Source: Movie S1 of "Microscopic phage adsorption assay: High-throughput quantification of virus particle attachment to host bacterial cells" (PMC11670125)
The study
The authors label phages (viruses of bacteria) with an amine-reactive fluorescent dye that binds exposed lysines, and track single particles by widefield fluorescence microscopy as they meet bacteria immobilised on a poly-L-lysine-coated coverslip in a sealed tunnel slide.

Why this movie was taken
It is a control on the labelled phages, following the bacteria for an extended period after the phages were added. It is a single phase-contrast panel: bacteria in focus appear as dark rods or dots on a grey background. The fluorescent phages are not shown in this channel. The multiplicity of infection was about 0.01 and experiments were held at 34 °C with a 100x, 1.40 NA objective. Strain and phage are not stated for this movie; most likely Escherichia coli K-12 with phage T4. The printed clock runs from 0.0 to 122.1 min over 408 frames, about 0.3 min apart. There is no scale bar; the paper gives a field of about 120 by 120 µm for its tracking videos.

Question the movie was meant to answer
What, if anything, happens to the bacteria over time after dye-labelled phages are added, when, and in how many of them?

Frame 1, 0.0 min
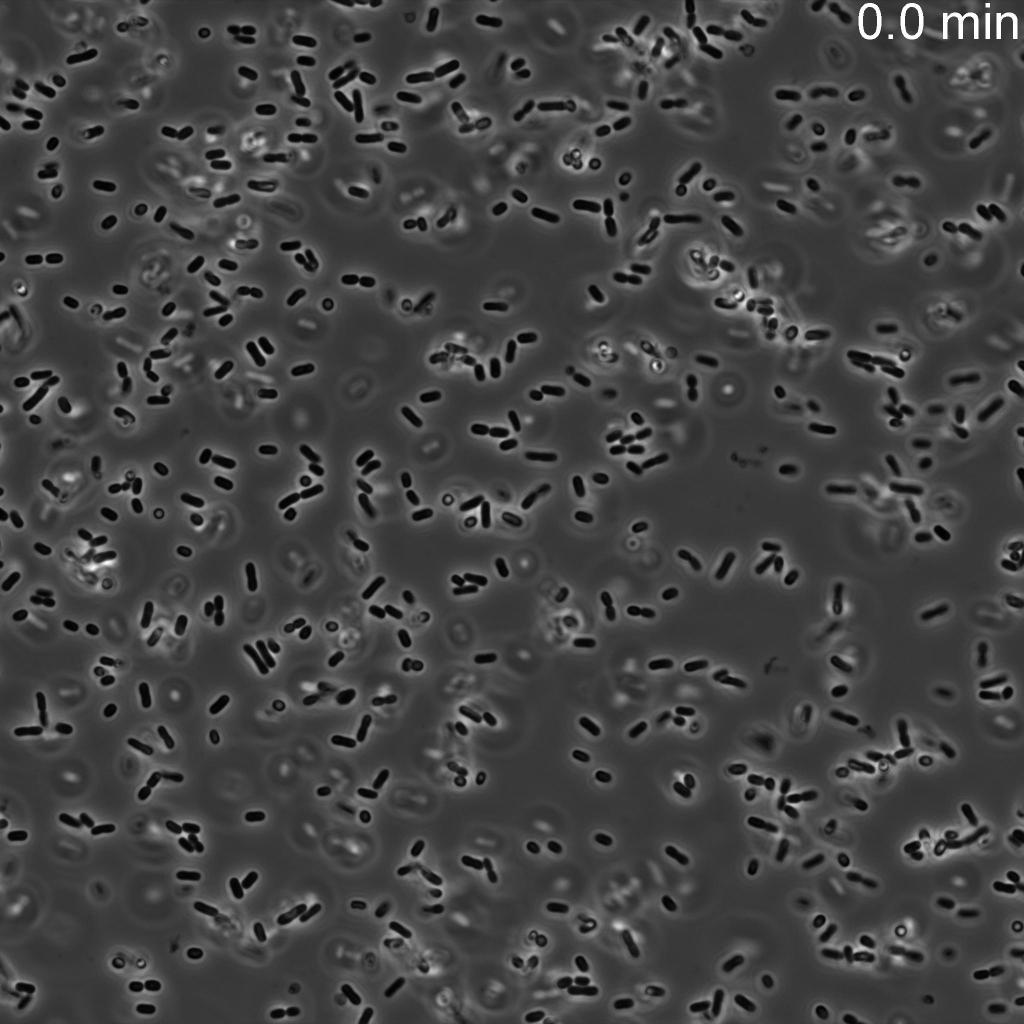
Several hundred rod-shaped bacteria, probably *E. coli*, are held to the poly-L-lysine glass by the attraction between their negatively charged envelopes and the polycation. Almost all the cells in focus are phase-dark with sharp edges, so their envelopes are intact and retain dense, protein- and ribosome-rich cytoplasm. Many are short rods, and some are pinched at mid-cell or lie as end-to-end pairs, which suggests that the culture was growing and dividing when it was mounted. The small rings and dots are probably cells attached by one pole and seen end-on, while the blurred cells in clumps sit above the glass.

The phages are too small to see here, so the bacteria must report infection. A phage such as T4 binds surface receptors, injects its DNA, redirects the cell to make virions, then uses holin and endolysin to breach the membrane and wall. Lysis would spill the cytoplasm and turn a dark rod into a pale ghost. In other work, T4 takes roughly 25-30 min at 37 °C.

The test is whether dye on capsid and tail lysines leaves the phage infectious. At an MOI of 0.01, only a handful of these cells should be infected first; their progeny could then infect neighbours. No lysis can be identified yet, and a single frame cannot show growth.

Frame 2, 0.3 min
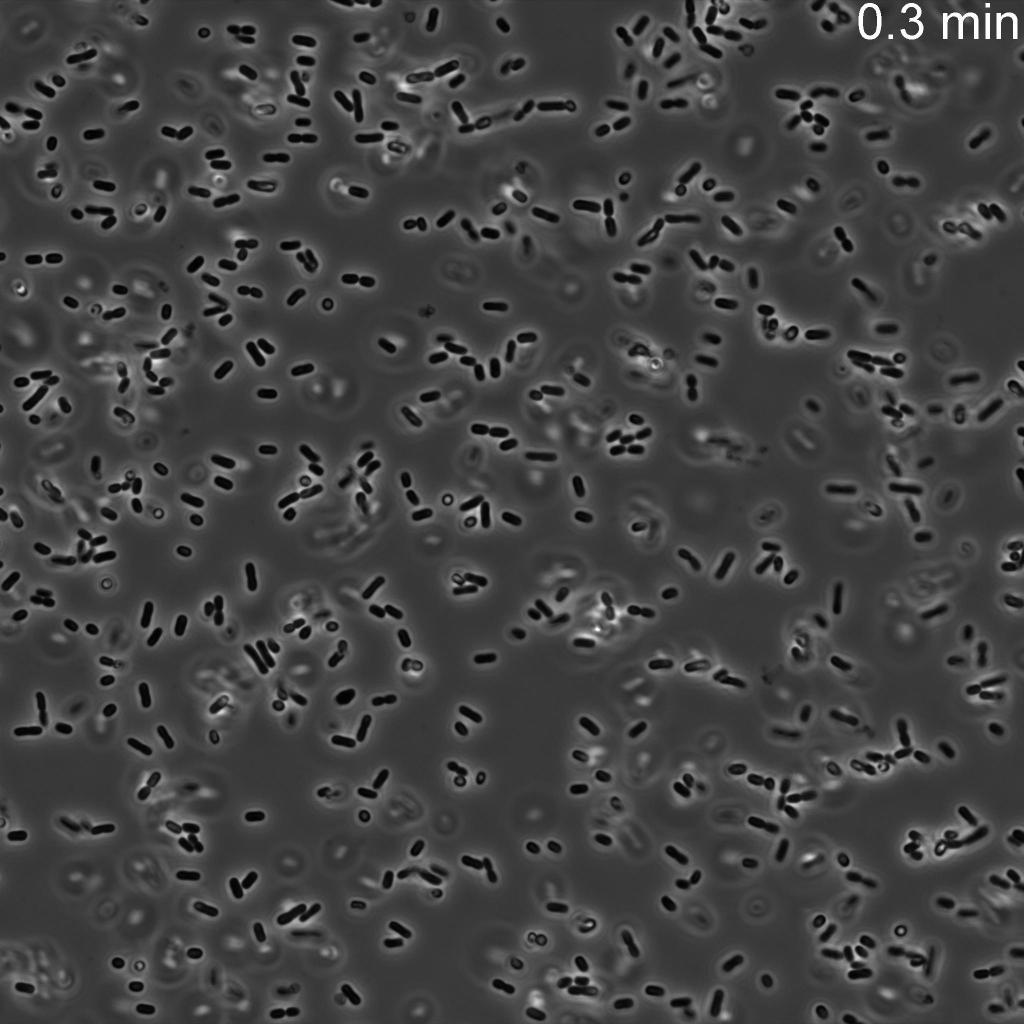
The bacteria are still sorting themselves into attached and loose populations, and nothing here looks like infection. Most rods keep the same place, orientation and dark interior over these 18 seconds, including the compact group of six or so cells near mid-field, so they are firmly bound and intact. Above them, the loose cells are mobile. Several blurred clumps have shifted or gone, and sharp rods now lie where some of them hovered, so cells have probably settled and attached there. Other rods have left without leaving pale ghosts, which fits detachment better than lysis. Brownian motion, residual flow or flagellar swimming could each drive this exchange, and two frames cannot separate them.

This refines the first note: a noticeable minority of in-focus cells were not yet firmly held. A vanished cell therefore cannot be counted as lysed unless its body fades in place. Growth is not measurable over 18 seconds.

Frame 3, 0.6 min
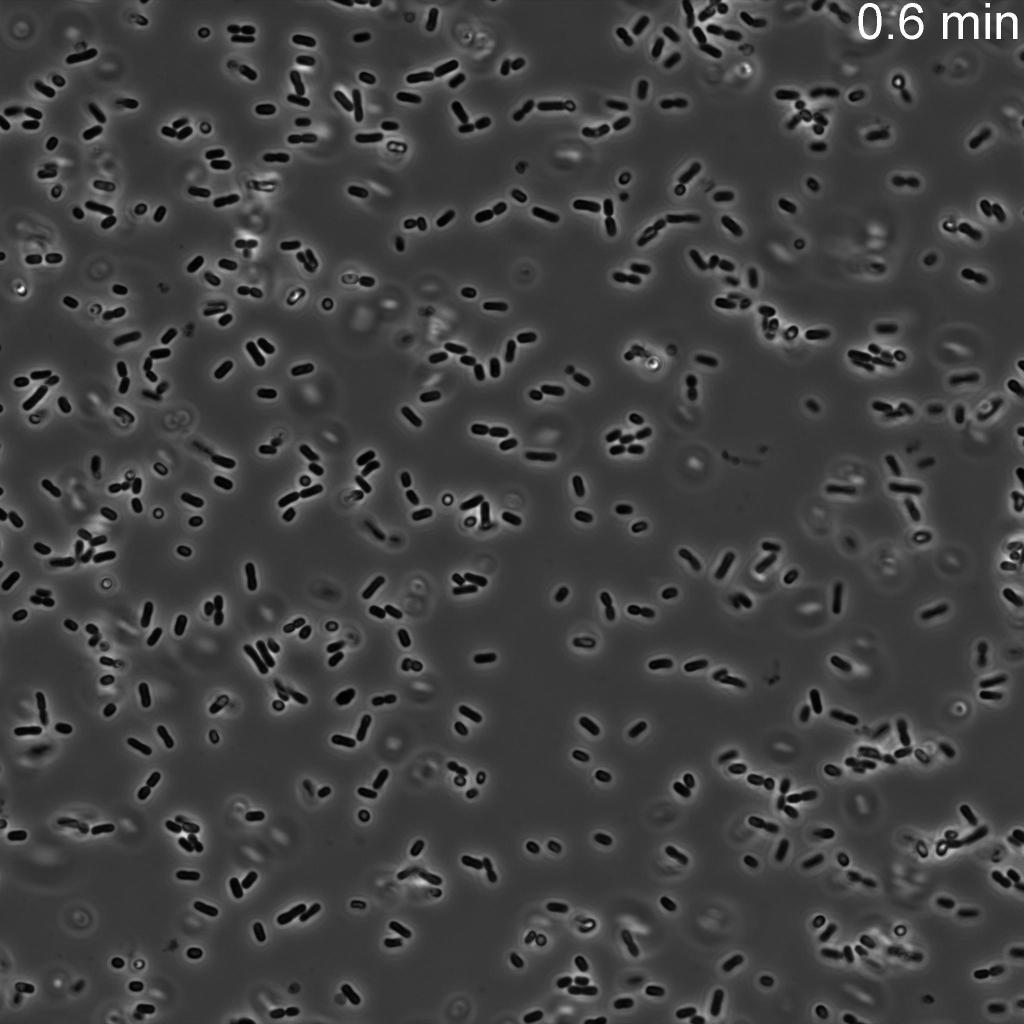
The loose bacteria are still being captured by or leaving the polylysine, and at least two attached cells have already broken down. A small upright cell in the upper right part of the field is a sharp dark ring at 0.3 min and a patch of specks by 0.6 min, and a rod near the right edge, dark at 0.0 min, now has specks at its site. Detachment would leave clean glass, so these cells probably lysed within 18-36 s. That is far too soon for a T4-like infection begun now; they were either infected or damaged before the recording.

Most firmly held rods, including the compact mid-field group, stay put and dark. Several blurred clumps have thinned, most clearly just below mid-field, where separate rods now lie flat, and a small cluster near the lower right edge has left without residue, so landing and detachment also continue.

One pale-centred rod in a short row right of mid-field has turned dark again, which a lysed cell could not do, while a nearby dark rod now has a pale centre. Both probably reflect tilting or a change of height relative to focus. A cell should count as lysed only if it pales or fragments in place and stays so.

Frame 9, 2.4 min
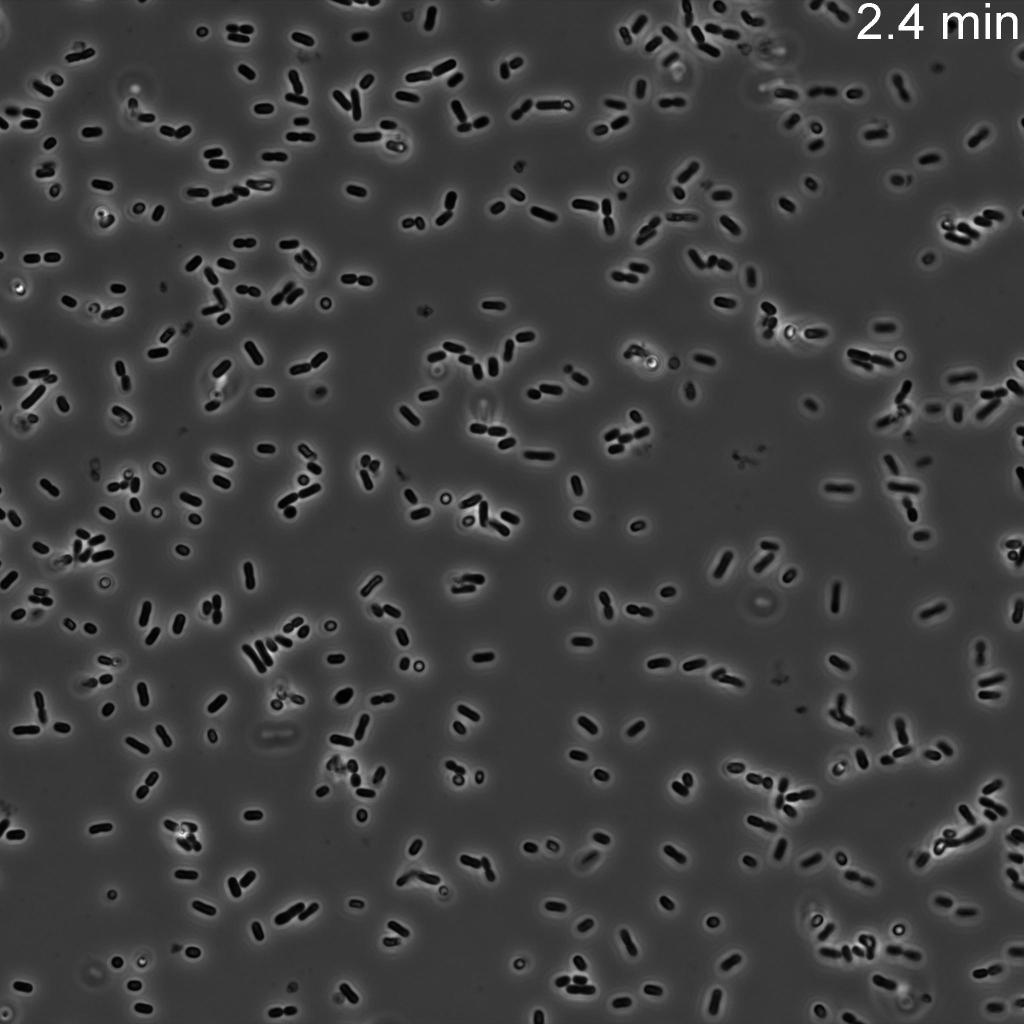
The suspended bacteria have largely left the layer above the glass, and among the attached cells a few are already bursting one at a time. A rod near mid-field is whole at 0.9 min and specks at 1.2, another near the top of the left half goes between 2.1 and 2.4 min, and a plump rod at the left edge swells at its end at 1.2 min and is an empty pale outline at 1.8. Each step takes about 18 s and leaves envelope material in place, so these are probably lysis. At barely 2 min they must come from infection or damage that preceded the recording.

The blurred cells thin out mainly in the first minute of this interval. *E. coli* sinks by only a few micrometres per minute, so residual flow or swimming probably carried many away, while polylysine captured others. New rods have joined the groups near the upper and lower right edges.

Weakly held cells are still being exchanged. The loose cluster at lower right rearranges, briefly lies flat and then mostly disperses without residue, which fits detachment. A pale-centred rod below mid-field has darkened again, strengthening the tilt or focus explanation.

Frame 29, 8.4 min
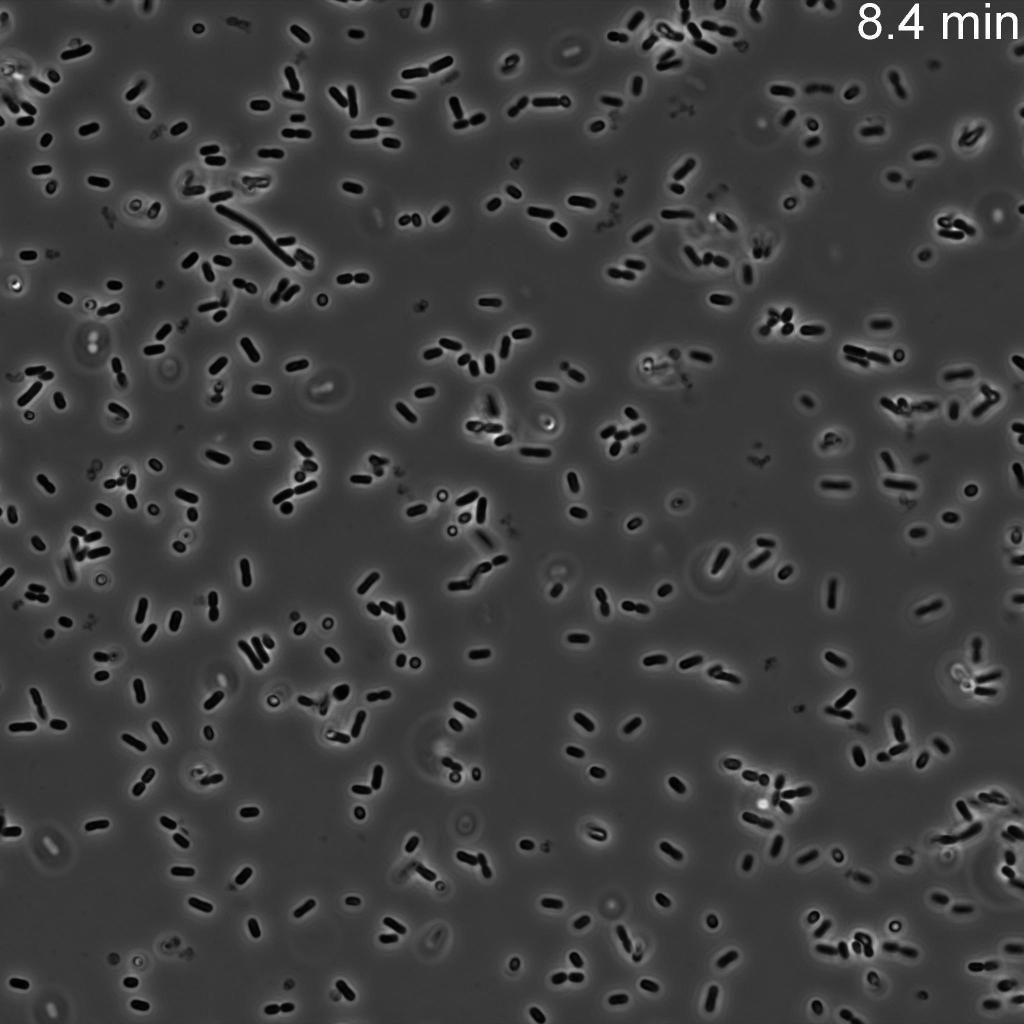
Attached bacteria are now bursting at several per minute, although most stay dark and intact. Roughly two dozen cells across the field go from dark, sharp rods to patches of specks in this interval, each within about 18 s. A rod just below mid-field is whole at 5.7 min and specks at 6.0; in a pair near the upper left, one rod turns into specks by 7.2 min while its partner stays dark. A few leave pale bodies instead: near the top of the left half, rods of one group fade to pale, still cell-shaped outlines by 2.7 min. Debris lying exactly where the cell lay fits sudden envelope rupture, while about ten other sites are simply clean afterwards, as detachment would leave them.

A T4-like burst this early requires infection before the recording began. Lysis from without (by many phages adsorbing at once) is unlikely at this MOI, and shock from mounting or from polylysine contact remains possible.

The pale-centred rod left of mid-field has darkened again, so it was not lysed. A filament roughly four rods long drifted in and settled at upper left by 4.5 min; it probably stopped dividing before landing, since it arrived full length. Growth remains unclear.

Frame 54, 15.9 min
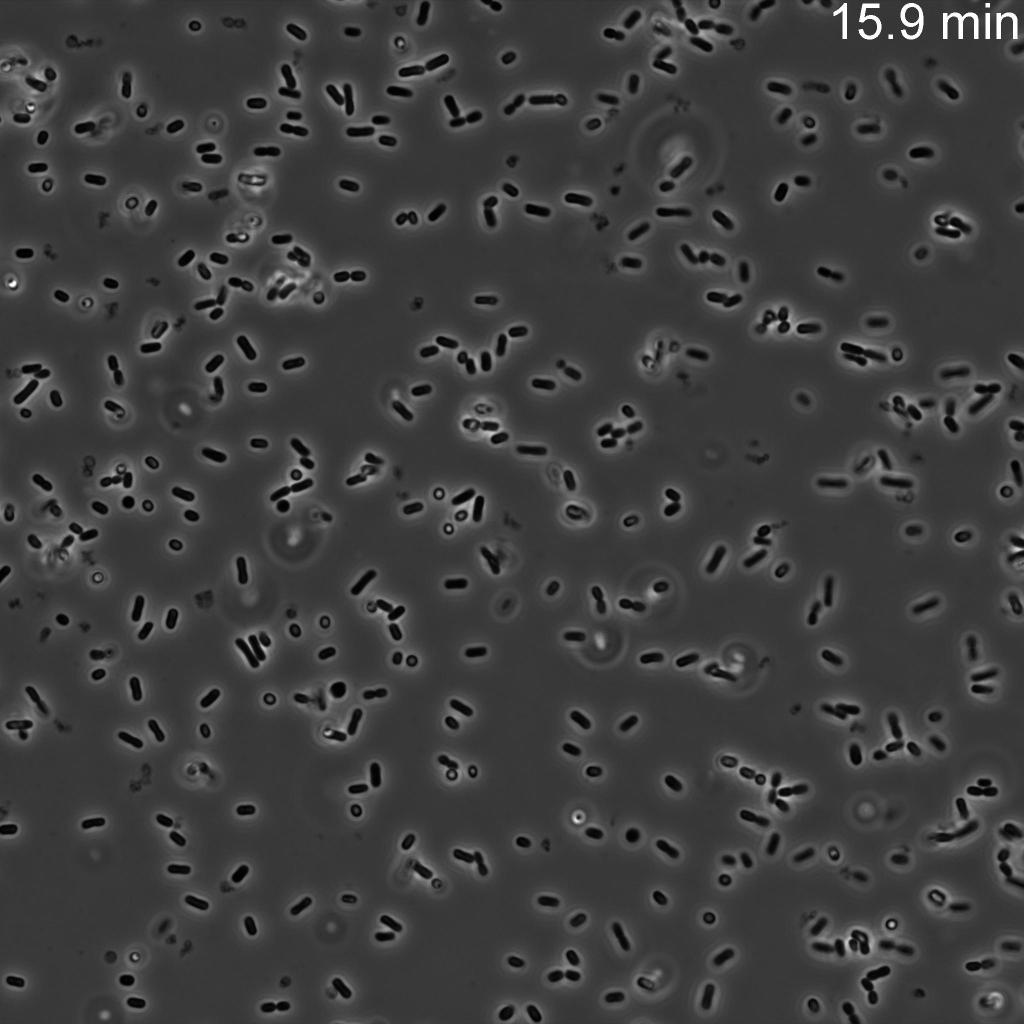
The bacteria keep bursting, but more slowly: about ten attached cells collapse in place in these 7.5 min, fewer per minute than before. At upper left, a long rod is intact at 9.9 min, a dark sphere at 10.2 and a pale remnant with specks by 10.8. The cell therefore lost its shape before its contents, as expected if the rigid wall fails first and the membranes give way moments later. A rod below and to its right fades to a pale, still rod-shaped ghost by 9.9 min, and a pinched rod at lower left is specks by 14.7 min. Clean disappearances elsewhere are probably detachment.

If the early losses were a first cohort of infected cells, this lull would be the time when released progeny develop inside new hosts; that is a guess, since phages are invisible here.

The filament lifts off whole at about 9.9 min and drifts to the right across the field within a minute, so even a long, flat-lying cell can lose its grip on polylysine.

The stable rods show no obvious elongation, so growth is probably slow. This weakens my early inference of active growth from pinched cells.

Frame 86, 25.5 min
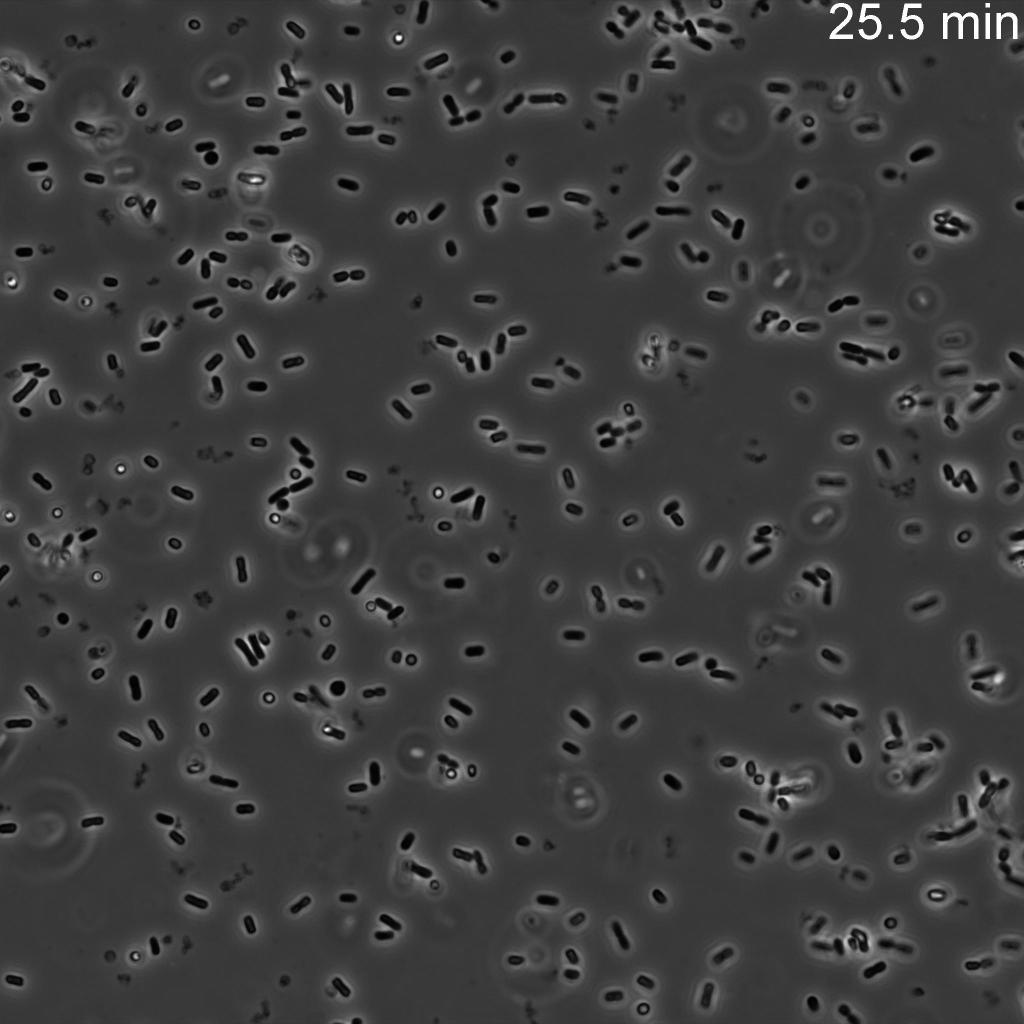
Lysis of attached bacteria is picking up again. Between two and three dozen cells collapse in place in this interval, most of them after 21 min. Right of mid-field, a horizontal rod is dark at 22.2 min and a broad patch of specks by 24.0; another is dark at 24.0 min and faint specks at 25.5. Close to 300 in-focus cells remain.

Many cells round up just before they burst. A rod in the upper part of the left half is a dark sphere at 16.2 min and residue by 16.8; others do the same near 18, 21 and 25 min, and in a stacked pair at upper left one rod has become a sphere in the current view. A weakened wall would let turgor round the cell up, as when phage endolysin cuts peptidoglycan, and the membranes then fail within a frame or two. The plump cell at lower left, round since about 8-12 min, shows that this second step can be delayed.

The timing suits a T4-like burst in cells infected near the start, or a second round from cells that burst in the first 8 min. An MOI of 0.01 predicts only a few infected cells here, so stress remains an alternative. Detachment still explains some losses.

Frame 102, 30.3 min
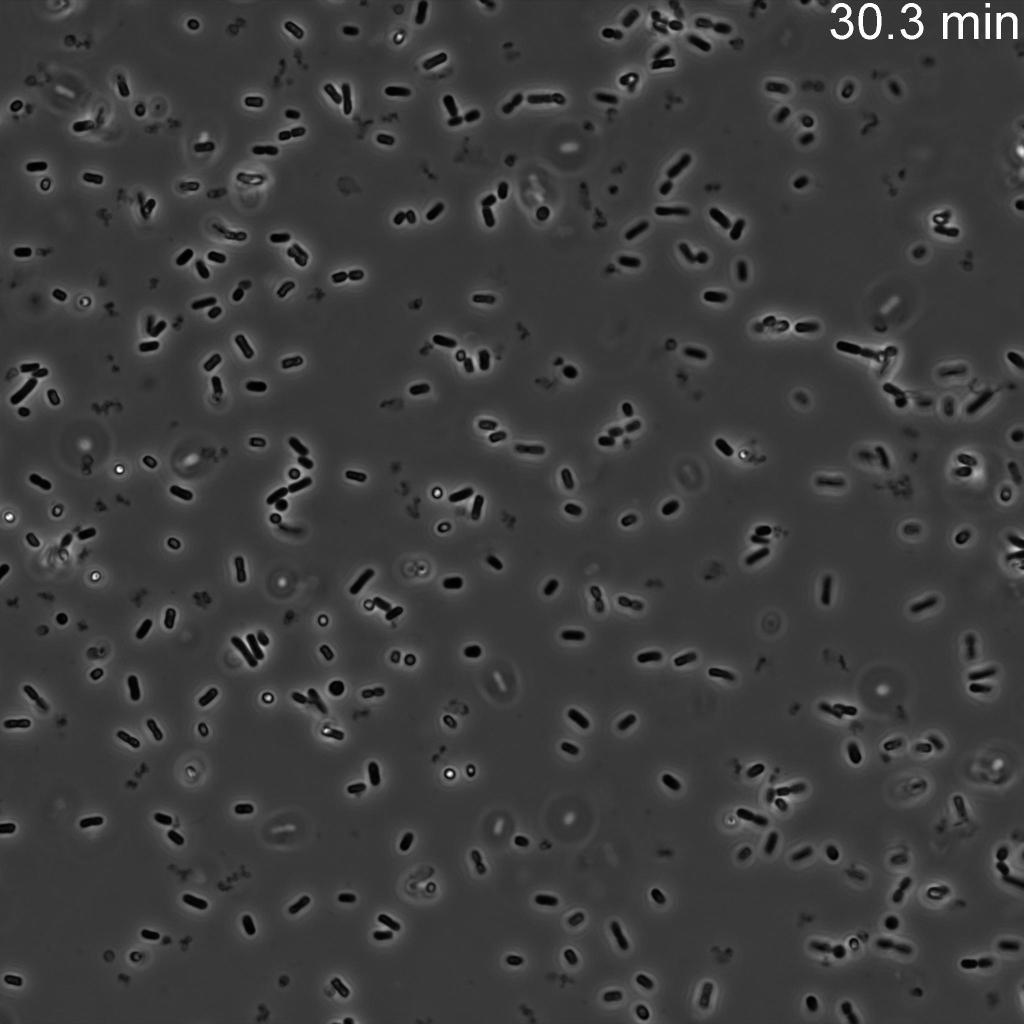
Lysis is accelerating into a wave: roughly thirty attached bacteria burst in less than 5 min, about six per minute and scattered over the whole field. Each goes from dark cell to specks in about 18 s. One rod above and left of mid-field is whole at 29.4 min and residue at 30.3. This speed fits rupture of a weakened wall, which spills the cytoplasm and leaves envelope fragments on the polylysine.

A good share round up first. The sphere in the upper-left stack was a rod at 25.2 min, a sphere at 25.5 and residue at 25.8. In phage lambda, cells lose rod shape when endolysin degrades the wall before the outer membrane is opened (PMC10865782), so brief rounding is compatible with phage lysis. The large lower-left sphere persists, so rounding does not set a fixed time to bursting.

The timing suits T4-like lysis, but an MOI of 0.01 predicts only about three infected cells. Progeny from the bursts of the first minutes could have infected many more, since T4 needs about 27 min in fast-growing hosts (PMC5911998); polylysine, light or the sealed slide could also contribute. Detachment continues: a three-cell group right of mid-field broke up by 26.4 min without obvious residue.

